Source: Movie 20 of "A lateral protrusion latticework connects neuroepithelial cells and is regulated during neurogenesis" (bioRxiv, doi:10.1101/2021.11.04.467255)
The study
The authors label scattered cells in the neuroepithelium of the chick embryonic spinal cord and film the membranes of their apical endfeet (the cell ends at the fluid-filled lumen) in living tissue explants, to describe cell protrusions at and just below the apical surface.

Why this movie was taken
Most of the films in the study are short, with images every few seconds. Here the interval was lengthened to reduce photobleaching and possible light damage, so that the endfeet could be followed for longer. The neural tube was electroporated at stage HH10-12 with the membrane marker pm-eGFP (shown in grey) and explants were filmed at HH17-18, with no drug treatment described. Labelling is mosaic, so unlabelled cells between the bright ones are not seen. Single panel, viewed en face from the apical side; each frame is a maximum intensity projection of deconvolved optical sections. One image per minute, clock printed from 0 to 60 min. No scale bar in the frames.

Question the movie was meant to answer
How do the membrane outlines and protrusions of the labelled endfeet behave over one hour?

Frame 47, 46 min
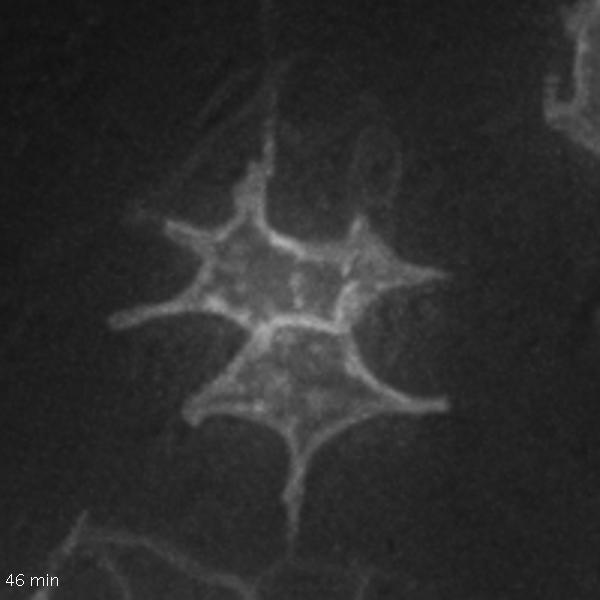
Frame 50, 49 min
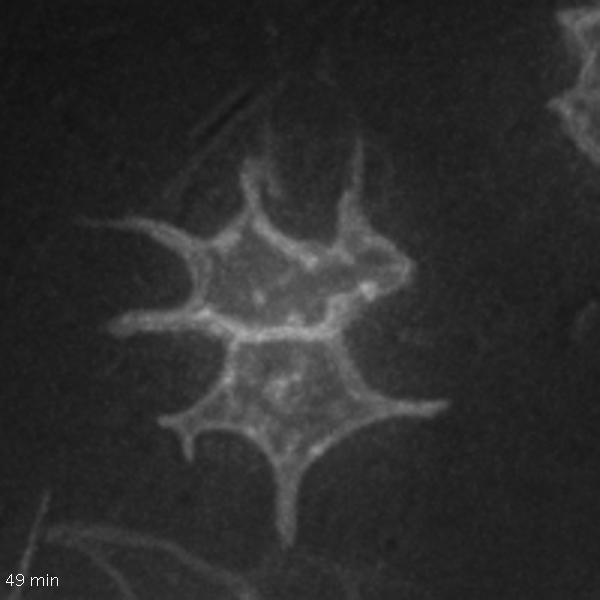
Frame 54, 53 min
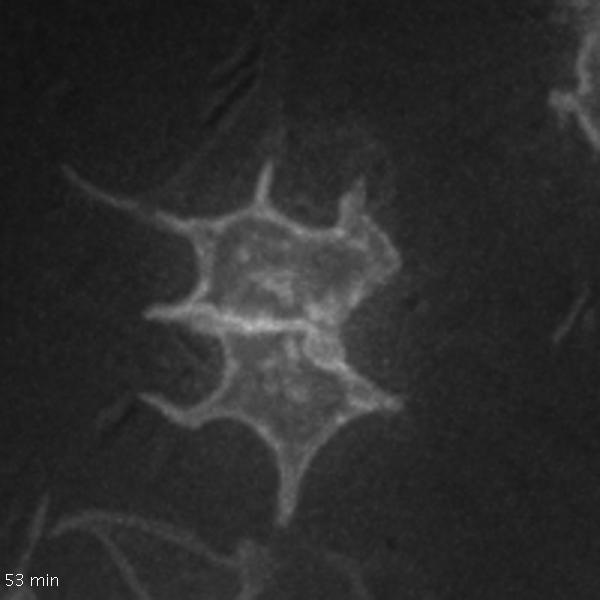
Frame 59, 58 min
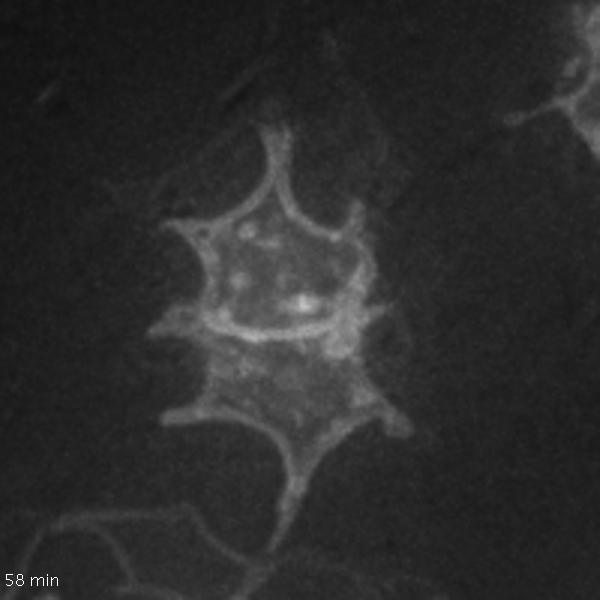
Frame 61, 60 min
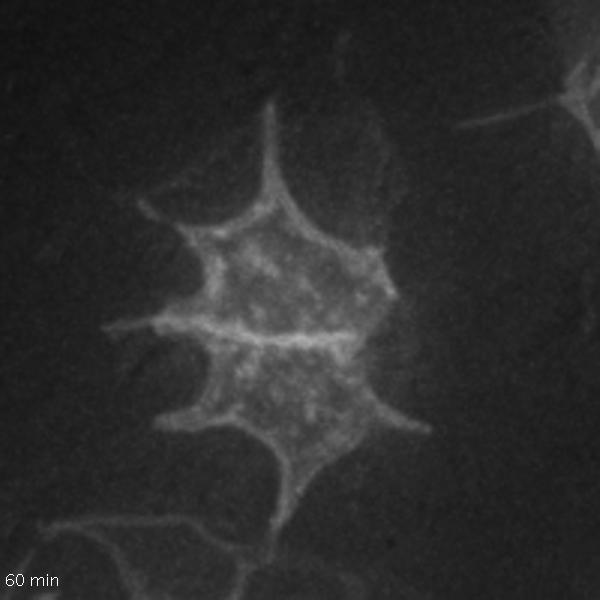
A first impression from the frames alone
A process that reaches a non-neighbouring endfoot seems to become long-lived, and the dim cell answers with its own membrane peak. Seen: the process is a short, variable stub until 44 min, lengthens by 46 min to the dim cell's outline, and then stays long with its tip at or near that cell to 60 min, while other fine threads on the pair come and go within minutes. The dim cell peaks toward the tip at 48 min and raises a short process at 55-56 min; the tip is back at its corner at 58-60 min. Inference: contact may stabilise the process or elicit a response, giving cells that share no junction a repeated meeting site. Overlap at different depths in the projection, or a persistent corner with no signalling, would look the same.

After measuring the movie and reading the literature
Endfoot process meets a dim cell twice
In one pair of cells in one film, a process from a labelled cell end overlaps the outline of a dim cell beyond its neighbour at about 46-53 minutes, is apart from it at 55-57 minutes and overlaps it again at 58-60 minutes; the paper already describes such meeting and retracting, and this film does not show that contact stabilises the process or makes the dim cell respond.

Endfeet of chick spinal cord progenitors carry processes at their corners that run around neighbouring cells. The first reader proposed that one such process, after reaching a dim endfoot beyond its neighbour, became long-lived, and that the dim cell answered with a membrane peak. The decisive tests, tip depth in unprojected stacks and lifetimes over many encounters, cannot be run here. Everything below is one process and two meetings.

The reaching is real. The process is a short, variable stub up to frame 46. In the next minute it grows from 31 to 78 px, and its tip meets the dim outline at frames 47-48. Brightness is steady and no frames are duplicated. Part of the approach is the bright pair shifting toward the dim cell.

The persistence is overstated. From frame 48 the process shortens from 87 px to 34 px at frame 55, and at frames 56-58 a gap separates tip and dim corner. It overlaps the corner again at frames 59-61. Two of three lateral corners with no visible labelled partner hold runs at 40 px or more that are as long or longer: ten and eight frames, against eight here. Against my reading, this process is long in 80% of the late frames, more than any other corner. Partners may also be invisible. Stabilisation is therefore unsupported, not disproved.

The 'answer' fails on timing and place. The same dim corner raised a conspicuous process at frames 36-38, about ten minutes before contact. The process cited at 55-56 min comes from another corner, about 90 px to the left. The contacted corner is strong again at frames 54-61, which fits a response but equally fits a corner that peaks by itself. A faint tent of dim membrane at frames 49-53 seems to converge on the withdrawing tip; it could be a brief tether, but its signal is near background.

Meetings between separate labelled endfeet appear in all five other movies opened, clear parting in three (8, 9, 21) and clear re-meeting in two (8, 21). Four of these were chosen by the authors to show contact. The paper says that protrusions of non-neighbours meet, extend along each other and retract, and plots contact durations. Fig. 6A prints this very movie with the process unmarked. Contact-dependent reciprocal guidance is known for fly cytonemes, and short-lived protrusions reaching past neighbours in mouse spinal cord.

The best reading is ordinary lateral-protrusion dynamics between two active corners; cause and real contact remain untested.

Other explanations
1. Contact stabilises the process (about 8%). For: it is longest during overlap and long in more late frames than any other corner. Against: it shortens from frame 48 and separates by frame 56; other corners have equally long runs. One event; the comparison processes may touch unlabelled cells, so this is not a refutation.
2. The dim cell responds to contact (about 5%). For: tent at frames 49-53 and strong corner ridge at frames 54-61. Against: a peak at least as strong at the same corner at frames 36-38, before contact; the 55-56 min process is at another corner. 1 of 1 contact episode is uninformative because the corner peaks without contact.
3. Brief adhesive tether drawing up the dim membrane (about 12%; compatible with the main explanation). For: dim outline appears to converge on the withdrawing tip over frames 49-53. Against: ridge near noise; the corner makes peaks on its own.
4. Overlap at different depths without contact (about 15%; also compatible with ordinary dynamics). Cannot be excluded in a maximum projection. Against: apparent convergence of the outline on the tip; lateral protrusions share a sub-apical level in the paper.

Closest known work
Nearest: PMC8995095 (passages opened), the published version of the source. Same: non-neighbour meeting and retraction, contacts over 10 min. Left as new: nothing established; only the untested question whether contact stabilises or tethers.
- PMC11789279 (passages opened): mouse spinal cord progenitors extend and retract protrusions beyond neighbours, median lifetime 4 min, with DLL1. Differs: all along the apicobasal axis, mouse slices.
- PMC9203819 (passages opened): Drosophila FGF source and recipient cytonemes show repeated contact association-dissociation and contact-dependent reciprocal guidance, tested genetically. Precedent for the reader's idea; different tissue and structures.
- PMC3104346 and PMC7550624 (not opened; search abstracts only): protrusion contacts between non-neighbours in Notch patterning.

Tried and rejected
- Local motion correlation of the dim region: mostly below 2 px, used only as a drift check.
- First analysis script failed on an unsupported argument; rerun as a check.
- Column ridge tracking to prove that the tent follows the tip: mostly 2-7 grey levels at frames 49-53, no better than background, so rejected as proof. The same method finds the visible dim process at frames 36-38.
- Low thresholds merge tip and dim cell at frames 49, 50, 53 and 59-61, so those tip positions are uncertain.
- Length boxes follow image corners, not tracked identities, so runs are approximate and undercount broadened tips.

